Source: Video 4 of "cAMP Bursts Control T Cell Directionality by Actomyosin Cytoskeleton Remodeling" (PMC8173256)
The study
The authors image living CEM cells, a human T lymphoblastic line, on glass coated with the chemokine CXCL12 and the adhesion molecule VCAM-1, and ask how the cytoskeleton and intracellular signals relate to cell shape and changes of direction.

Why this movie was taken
It follows non-muscle myosin IIA and one pool of actin in the same living cell. The cell expresses MyH9-GFP (myosin IIA heavy chain) and is labelled with SiRActin, loaded before contact with the coated glass and rinsed, which the authors use to mark stable rather than newly polymerised actin, and with Hoechst (nucleus). No drug or uncaging is mentioned. Three panels show the same cell: left green with blue, middle red with blue, right the overlay. The colour key is not given; green is most likely MyH9-GFP, red SiRActin and blue Hoechst. Wide-field imaging at 37°C, one image every 10 s; printed clock 00:00 to 08:20 (min:s). Scale bar 10 µm.

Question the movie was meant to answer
Where are myosin IIA and stable actin in the cell, and how do their distributions compare as the cell's shape and movement vary over time?

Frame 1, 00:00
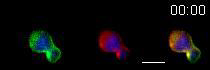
This CEM T cell crawls by amoeboid migration. In T cells generally, CXCL12 signals through CXCR4 to drive actin assembly and activate integrins, VCAM-1 gives the integrin VLA-4 a foothold, and myosin IIA pulls on actin filaments to squeeze the cell body forward and retract the rear, often a knob-like uropod. Because SiRActin was loaded before contact and rinsed out, the authors read it as older, stable filaments, so freshly built protrusions may be poorly marked. The movie asks whether myosin IIA stays with that stable pool as the cell changes shape.

At the start the cell is already asymmetric: a rounded body about 9 µm across, holding most of the nucleus, joins a smaller lobe through a constriction. Myosin IIA outlines the cortex of both parts and concentrates in a patch on one side of the lobe, next to the neck. Stable actin is also enriched there, so the two overlap strongly, as expected of a contractile site. Both also give a diffuse signal in the body on the side away from the lobe, where the nucleus leaves room for cytoplasm. They differ most clearly in the lobe, whose outer rim has myosin but little SiRActin. Faint Hoechst signal in the lobe may mean that part of the nucleus extends into it. One frame cannot tell whether the lobe is a uropod or a new protrusion.

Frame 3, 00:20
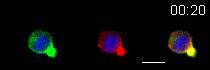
The cell is contracting its small lobe, and myosin IIA and stable actin gather there together. Within 20 s the lobe shrinks from a thin-rimmed bulge about 6-7 µm across to a compact knob of about 4 µm, while the main body rounds up and its far edge barely moves. At 00:10 myosin already fills much of the lobe, while SiRActin is still patchy, strongest in the original patch beside the neck and weaker toward the outer side. By 00:20 both fill the knob, and SiRActin also lines the neck's flank.

This sequence resembles a bleb-like bulge being pulled in as an actomyosin cortex builds up, though a contracting uropod would look similar. Compaction alone could explain the brighter myosin, whose summed signal at this end finishes about where it began. It does not explain SiRActin, whose sum there rises by about half while the rest of the cell loses nearly a fifth and the cell's total stays constant. Some stable filaments have therefore probably moved to the knob, although a focus change or the knob's partial saturation could distort these sums. Hoechst is no longer discernible in the lobe; any nuclear extension has either withdrawn or is masked by the bright knob.

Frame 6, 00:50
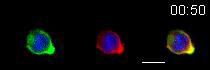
The cell is drawing the knob into its body, turning a two-part shape into a single teardrop with myosin IIA and stable actin still concentrated together at its narrow end. The knob's tip moves 1-1.5 µm toward the body, and its base broadens until the constriction has nearly gone. Both proteins also run up the adjoining flanks, which probably lets contraction there pull the knob in.

By 00:50 myosin outlines much of the body as a sharper rim, and SiRActin follows it on the knob side. This could be cortical recruitment, although a small focus shift could also sharpen the rim. Opposite the knob, some myosin remains, while the SiRActin seen along that edge until 00:30 becomes weaker and more diffuse.

That opposite edge shifts outward by less than 1 µm, a hint that the knob could be becoming a rear. A uropod now seems somewhat more plausible, but without clear travel a slowly retracting bleb remains possible.

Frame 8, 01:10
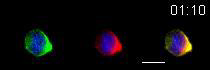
The cell is absorbing the last of the knob and appears to be starting to move, with the contractile end trailing. In 20 s the knob's tip advances about 1-1.5 µm (3-4 µm/min) and the nucleus nearly 1 µm the same way, while the opposite edge moves out only about half a micrometre. The cell therefore both shortens and shifts away from the knob. That favours a uropod-like rear over a simple retracting bleb, although a small step could still include stage drift.

Drift cannot explain the shortening or the reshaping. The constriction disappears, and the knob becomes a blunt cone continuous with the body. Myosin IIA brightens along one flank by 01:00, and by 01:10 it fills a wedge between nucleus and tip. Stable actin occupies the same wedge and flank, so the pair now form a rear cap. Contraction there probably pushes nucleus and cytoplasm forward.

The leading side keeps a weaker myosin rim and little SiRActin. It has no distinct lamellipodium here, but newly polymerised actin could be poorly marked.

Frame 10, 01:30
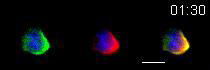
The cell keeps advancing with its contractile end behind. The rear tip, nucleus and leading edge each move roughly 1 µm or slightly more in the earlier direction over 20 s. Two successive intervals at 3-4 µm/min strengthen the reading of this end as a rear, although slow stage drift could still contribute.

The rear itself is flattening. Its pointed cone becomes a broad, rounded crescent, and myosin IIA and stable actin spread together from the tip along the flank that was weaker at 01:10, so they now cup the back of the nucleus. Contraction across this wider cap probably drives the body forward as the last of the knob is absorbed.

At the front the two diverge further: diffuse myosin remains, but SiRActin has almost gone. The leading outline becomes uneven, and the myosin rim fades along the adjoining side, where faint Hoechst signal reaches the edge. A weakened cortex could be letting the cell bulge there, but defocus could also blur that rim.

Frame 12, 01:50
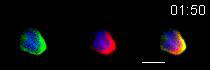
The cell keeps moving with its actomyosin cap behind, for a third interval, and this time its rear outpaces its front. The rear edge moves about 1.4 µm in 20 s, the nucleus slightly less, and the faint leading edge about 0.8 µm, so the cell shortens by roughly half a micrometre. Uniform stage drift would not shorten it, which favours active rear retraction, though the dim front is hard to place exactly.

Within the cap, the two proteins begin to separate. Both stay strong at the outermost rear and along one flank, but on the other flank myosin IIA weakens to a thin rim while stable actin persists in a broader band reaching inward beside the nucleus. Myosin may be leaving these filaments, so stable actin need not mark where contraction is strongest, although out-of-focus SiRActin could broaden its band.

The front still has diffuse myosin and little SiRActin. Its uneven outline has smoothed, giving no support to a growing bulge there.

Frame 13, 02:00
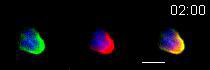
The cell rebuilds a continuous myosin IIA cap as its rear keeps advancing. In 10 s the rear edge moves about 0.6 µm, roughly the earlier speed. The nucleus shifts the same way, while the dim front moves perhaps 0.2-0.4 µm, too little to measure further shortening reliably.

The clearer change is in myosin: on the flank where it had thinned, it now forms a thicker, brighter band continuous with the rear. Stable actin still occupies that side, so the two overlap again. This corrects the last note: the separation was brief, and does not show lasting loss of myosin from these filaments. Motors may have reassembled on actin that stayed in place, though a small focus change could also restore the rim.

The rear corner becomes rounder and the opposite flank slightly indented, perhaps from uneven cortical tension. SiRActin remains scarce at the front, around the forward part of the nucleus.

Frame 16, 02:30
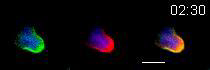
The cell is elongating again: its front pushes out while its rear nearly stops and narrows into a rounded, uropod-like end. Over 30 s the rear tip advances no more than about 0.2 µm, although one adjoining flank draws in by about 0.7 µm; before this the rear was moving at 3-4 µm/min. The faint front extends by roughly 1 µm. This reverses the earlier shortening. Both flanks beside the nucleus become concave by 02:20, and by 02:30 one forms a clear notch, so cortical tension there may be squeezing the cell body, or the front may simply be widening ahead of the cap.

Myosin IIA and stable actin still share the rear, but by 02:30 myosin's broad wedge thins to a rim and the overlap shifts toward SiRActin. Myosin may be dispersing while the filaments persist, perhaps easing retraction, although focus or bleaching could contribute. Stable actin's band also narrows, and diffuse SiRActin signal increases over the nucleus.

Faint, ragged myosin-containing extensions appear at the front, with weak SiRActin only along one side, consistent with newly formed protrusions.

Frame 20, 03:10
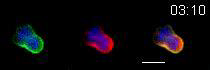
The cell's rear only creeps while its front consolidates, stretching the cell across a waist. Over 40 s the rear edge moves about 0.5-0.8 µm, roughly 1 µm/min and far below its earlier pace, but the front reaches about 1.5 µm further along the cell's long axis. The ragged extensions give way to a broader lobe with a faint myosin IIA rim, visible from 02:50. Adhesion probably holds the rear while the front advances, though reduced rear contraction would look similar.

At the rear, myosin continues to thin to a narrow cortical line, while stable actin keeps a broader band between that line and the nucleus. The separation now lasts through several frames, unlike the brief one at 01:50, although out-of-focus SiRActin may broaden its band.

Both proteins also extend forward along the flank opposite the earlier notch, and the weight of both, myosin's more than SiRActin's, shifts from the rear tip toward that flank. The flank bends inward by 03:10 as the notch opens into a smoother slope, perhaps because cortical tension spreads along the side. Hoechst signal spans the waist, suggesting that the nucleus is elongating through it.

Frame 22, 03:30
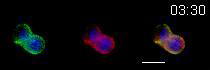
The cell is losing its contractile rear and building up actomyosin at the former front, which suggests its polarity is weakening and may be reversing. The old rear swells into a rounder body, and its edge moves back by a few tenths of a micrometre as myosin IIA and stable actin fade there. Simply holding by adhesion, as suggested at 03:10, would not explain this rounding; relaxed cortical tension fits better, although defocus could also weaken the cap.

Meanwhile the front lobe's tip advances about 1 µm by 03:20, then withdraws slightly less, while the waist sharpens. At 03:20 both proteins stay strong along one flank, so the stronger cortex is passing round that side of the cell; by 03:30 they shrink into a small bright point at the lobe's side, perhaps a contracting protrusion. The lobe's opposite rim also gains myosin with some SiRActin, as a new contractile cortex would. Neither protein is strongly one-sided at this moment.

Hoechst becomes concentrated in the rounder body, with a fainter part in the lobe. Contraction at the waist and lobe may be pushing nucleus and cytoplasm back.

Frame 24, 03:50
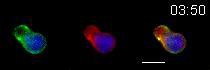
The cell's reversal is becoming clearer: the former front is turning into a contractile knob, while nucleus and cytoplasm gather in the old rear. Hoechst in the lobe first retreats toward the neck, then is no longer discernible by 03:50, and the centre of the Hoechst signal moves about 1.5 µm toward the old rear. Neither end of the cell moves by more than a few tenths of a micrometre: the body rounds up in place, and the lobe closes into a rounded bulb without withdrawing. This is therefore internal redistribution, probably driven by contraction of lobe and neck.

The small side protrusion pulls in by roughly 2 µm and merges with the flank as a bright spot where myosin IIA and stable actin overlap, supporting the contraction proposed at 03:30. SiRActin rises diffusely in the lobe, then fills it strongly: its sum there nearly doubles while the rest of the cell loses about a third and the total is unchanged, so filaments have probably moved there. Summed myosin also rises in the lobe, but less, and stays mainly at the rim and flank, although out-of-focus cortex could contribute to the interior SiRActin.

The layout now resembles the start, but lasting reversed travel is not yet shown.

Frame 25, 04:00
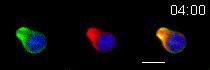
The cell is now contracting the former front: myosin IIA has joined stable actin throughout the lobe, and the lobe is being pulled into the body. In 10 s its tip withdraws by about 1 µm, after holding nearly still over the previous 20 s, while the body's opposite edge barely moves. The rounded lobe and its neck become a blunt cone, much as the first knob did by 00:50.

At 03:50 myosin lined a dim lobe interior already filled with SiRActin; now it fills that interior and is brightest at the tip and along the flank that had the bright spot. Motors have probably assembled on filaments already there, the reverse of 00:10, when myosin filled the lobe first, so neither protein consistently leads. Summed over the lobe, both rise by roughly a fifth to a quarter, so material is still arriving in step with this filling; shrinkage or a focus shift could make the interior look fuller too.

SiRActin fades further over the nucleus, and the body keeps only a thin myosin rim. The cell has a new contractile pole, but has not yet travelled away from it.

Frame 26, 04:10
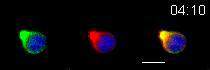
The cell keeps pulling in its new contractile pole, and this is still retraction, not travel. In 10 s the tip moves a further 1 µm or so toward the nucleus, at about the same pace as in the previous interval or slightly faster. The nucleus shifts by about half a micrometre and the body's opposite edge hardly at all. Stage drift would carry them along with the tip, so the cell is truly shortening.

The blunt cone tightens into a smaller, angular wedge. Myosin IIA, uneven at 04:00, now fills it strongly and continues along one flank beside the nucleus. Stable actin occupies the same wedge and flank, but the overlay shifts toward myosin at the tip, so motors have probably kept accumulating on filaments already there. Compaction alone should raise both signals, though saturation could hide a rise in SiRActin.

The rest of the body keeps a thin, patchy myosin rim, probably a softer cortex that can take up the displaced cytoplasm.

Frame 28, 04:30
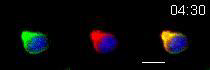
The cell may be starting to travel away from its new contractile pole, toward the former rear. At first the rear tip hardly moves while the opposite edge bulges out by about 0.4 µm. By 04:30 the tip has advanced about 0.9 µm, with the nucleus shifting roughly half a micrometre or more the same way and the free edge slightly further out. This is the first sign that retraction is becoming travel, although stage drift could explain part of one such step.

Myosin IIA and stable actin spread from the tip along both flanks, turning the wedge into a broader cap behind the nucleus, as at 01:30. Contraction there probably pushes the nucleus and cytoplasm forward. In the overlay the tip shifts back toward SiRActin, so its myosin excess at 04:10 was brief.

The leading side tapers, and its myosin rim, continuous at 04:20, becomes faint by 04:30. A softened cortex would allow that side to yield, though defocus could also dim it.

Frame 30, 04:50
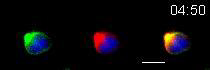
The cell is still pulling in its new rear, but this remains mostly shortening, with only modest travel. The rear corner advances about 1.5 µm in 20 s. The nucleus and free edge shift roughly 0.5 µm the same way, mostly by 04:40, then nearly stop. A second step in the same direction supports the reversal, and stage drift alone could not shorten the cell. The rear corner becomes blunter and the cell rounder, as expected when a contracting pole merges into the body.

Within the cap, myosin IIA and stable actin partly separate again. By 04:50 myosin gathers into a compact patch at the rear corner, while SiRActin fills a broader wedge reaching the nucleus. Along one flank the reverse holds: a myosin band runs beside the nucleus where SiRActin is weak. Motors probably redistribute faster than these filaments, although out-of-focus SiRActin could widen the wedge.

The leading side has a faint, uneven myosin rim and little stable actin, with no clear sustained protrusion.

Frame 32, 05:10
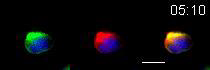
The cell is swinging its contractile cap from the rear corner onto one flank, so its axis of contraction may be turning. The flank is the one where a myosin IIA band ran beside weak SiRActin at 04:50. Stable actin extends along it by 05:00, and by 05:10 both proteins form a thick, overlapping band there, with myosin's centre having swung about 30° and SiRActin's about 20°. On the opposite flank, both fade, but myosin thins further, leaving residual SiRActin beside a narrow rim. Cortical flow could carry the two sideways together, although local assembly on one flank and loss on the other would look the same.

The rear keeps drawing in by nearly 1 µm, but the nucleus barely moves, so little of this becomes travel. The free edge reaches at most about half a micrometre further by 05:10, as a smooth bulge with a faint myosin rim and little SiRActin. Contraction may be pushing cytoplasm into this softer side, though new actin could be poorly marked and a focus shift could reveal an existing rim. Diffuse SiRActin rises over the nucleus.

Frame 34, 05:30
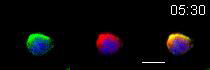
The cell is widening its contractile cap into an arc behind the nucleus and beginning to shift sideways, away from the thickly banded flank. Myosin IIA and stable actin extend further along that flank by 05:20, and it flattens toward the free edge as it moves inward about 0.5-0.8 µm. The side across the nucleus moves outward by at least half a micrometre, and the nucleus shifts about half a micrometre the same way, consistent with the turning axis proposed at 05:10. The rearmost edge also advances nearly 1 µm, while the faint bulge at the free edge extends at least 0.5 µm further by 05:20 and then holds, so along this axis the cell moves more than it shortens. Stage drift could add to this step, but not to the change in the cap.

Where myosin had thinned to a rim beside residual SiRActin, it partly returns, so the cap has broadened rather than swung wholly onto one flank. Motors again seem to reassemble on persisting filaments. Opposite the arc, the myosin rim fades, perhaps marking a softer cortex that yields to the displaced cytoplasm, although defocus could also dim it. The bulge at the free edge gains no clear lamellipodium.

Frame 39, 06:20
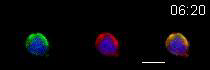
The cell withdraws the bulge at its former free edge and rounds up, so the travel suggested at 04:30 has not lasted. By 05:40 myosin IIA and stable actin have entered the bulge together. It shrinks to a bright corner at 05:50 and is absorbed by about 06:00, pulling that edge in by roughly 1.5-2 µm, much as a bleb is retracted once a contractile cortex assembles inside it. The nucleus shifts back about 1 µm, and the opposite side swells slightly.

The thick cap meanwhile thins into a cortical arc, with both proteins overlapping over about half the cell. Tension is not clearly equalising: myosin stays as one-sided as at 05:30, its centre turning further toward the absorbed bulge, and it is SiRActin that becomes more even. Summed myosin falls by more than a quarter and SiRActin by about a fifth while Hoechst holds steady, so part of the dimming is loss of detectable signal rather than spreading, through bleaching, defocus or dispersal.

Opposite the arc's centre, near the lost bulge, a small pointed extension appears from about 06:00–06:10. It has weak SiRActin and very little myosin, so not every protrusion excludes this actin pool. It could be a new front or a tether left by retraction.

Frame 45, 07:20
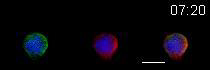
The cell has lost most of its contractile arc and pushes out a broad lobe, so it is becoming two-part again. The pointed extension is no longer distinct by 06:40, and a faint SiRActin-bearing bulge emerges a few micrometres along the edge by 07:00, growing to project about 2 µm by 07:20. Its late appearance, after the arc has thinned, suggests that cytoplasm yields into a soft patch of cortex, though local actin assembly could also drive it.

Myosin IIA first extends along one flank at 06:50, then thins to a faint rim around the nearly round body. Stable actin moves on round the cell, concentrating as a band on that flank ahead of myosin's centre, and fills the lobe, where myosin is barely visible. The two proteins now match less well across the cell than during any earlier cap. Filaments may have moved in ahead of motors, or residual SiRActin may label new ones. Both summed signals fall by about a fifth while Hoechst does not, so bleaching or defocus could also weaken the thin myosin rim.

The opposite flank moves out by about half a micrometre or slightly more, and the nucleus shifts about 1 µm that way, away from the SiRActin band, but the cell as a whole shows no sustained travel.

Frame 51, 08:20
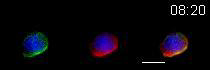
The cell builds a new contractile band along one flank of the lobe, which ends up at a corner rather than becoming a lasting front. The lobe first becomes a cone, then broadens and blunts by 07:40 as the myosin IIA rim strengthens. By 07:50 myosin and stable actin concentrate in a shared band at its base. That flank straightens and moves inward by about 1 µm, while the lobe's tip ends up some 5-6 µm to the side, mostly between 07:40 and 07:50. Contraction probably squeezes it there, though so large a step in 10 s could equally be regrowth on the uncontracted side.

Motors lag again inside the lobe: SiRActin fills it while myosin stays on the flank, reaching the lobe's outer edge clearly only by 08:20, as the lobe compacts. Summed myosin stays at about half its 05:20 level, so the new band gathers remaining motors and does not rule out bleaching in the earlier loss. Summed SiRActin recovers by nearly a quarter.

The nucleus shifts perhaps half a micrometre away from the band, too little to establish travel. Since 02:30 the contractile sector has passed from the old rear round one side, across the former front and back again, almost always in the same sense. Across the movie, the two proteins overlap at shifting contractile sites but separate temporarily: stable actin often fills lobes while myosin concentrates at the cortex.

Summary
This CEM T cell changes shape by moving its actomyosin contraction from one part of the cortex to another. Myosin IIA pulls on actin filaments, probably withdrawing lobes and pushing nucleus and cytoplasm toward softer cortex. From 00:00 to 00:50 the cell compacts a small lobe into a knob. By 01:10–01:50 the knob becomes a broad rear cap, and the cell advances at about 3–4 µm/min. From 02:00 the rear slows, and by 03:10 its myosin has thinned while the front extends. The layout then inverts: by 03:50 the nucleus occupies the old rear and the former front is a lobe rich in stable actin, which myosin fills at 04:00. This new pole shortens the cell but gives only brief, modest travel. Contraction moves onto one flank by 05:10, spreads into an arc, and thins by 07:20 as another lobe emerges. A new flank band forms from 07:50. The cell ends about 4 µm from its starting position.

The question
The movie answers partly. Myosin IIA and stable actin overlap most strongly when one contracting cap dominates, as at the rear at 02:20 and at the opposite pole at 04:00–05:00, when the two images correlate at about 0.95 across the cell. The pair therefore follows the current contractile pole, not a fixed end of the cell. The match drops to about 0.4–0.5 around 07:00–07:30, when the arc has thinned. It is also incomplete at 03:50 and 08:20, when SiRActin fills a lobe while myosin favours its rim or flank. The leading side during travel has little SiRActin, but some lobes contain it. One cell in wide-field cannot establish whether either protein causes movement. Blur and saturation limit local comparison, and myosin's summed signal halves after 05:20, so late absences of myosin are weak evidence. SiRActin specificity for stable filaments is the authors' assumption, not tested here.

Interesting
First, the contractile sector travels round the cell. It leaves the rear along one flank (02:30–03:20), reaches the former front by 03:50, then passes along the other side (05:10–06:50) and returns near its old place by 07:50: almost one full turn in about five and a half minutes, always in the same sense. The cell body does not turn with it at 03:10–03:50, when the long axis stays put. I am confident of the path after 04:00, less so at 03:30–03:40, when neither protein is strongly one-sided, and one turn in one cell may be chance. Rho GTPase waves are known in other migrating cells (PMC7380942); a RhoA reporter, plus local optogenetic RhoA activation, could test for one here.

Second, myosin thinned and returned where SiRActin persisted (01:50–02:00; 05:10–05:30). Motors may exchange faster than their filaments. Confidence is moderate, since focus also affects rims, and SiRActin can itself stabilise filaments (PMC12684325). FRAP of myosin and photoconverted actin under confocal imaging, with and without SiRActin, would compare turnover.

Third, the nucleus appeared to span the waist at 03:10, then left the lobe by 03:50 as stable actin filled it, before the lobe itself withdrew. Pressure could drive it like a piston, or the cytoskeleton could pull it. The shift is fairly clear, the mechanism speculative. Disrupting LINC complexes or locally inhibiting myosin, with three-dimensional imaging, could separate these.

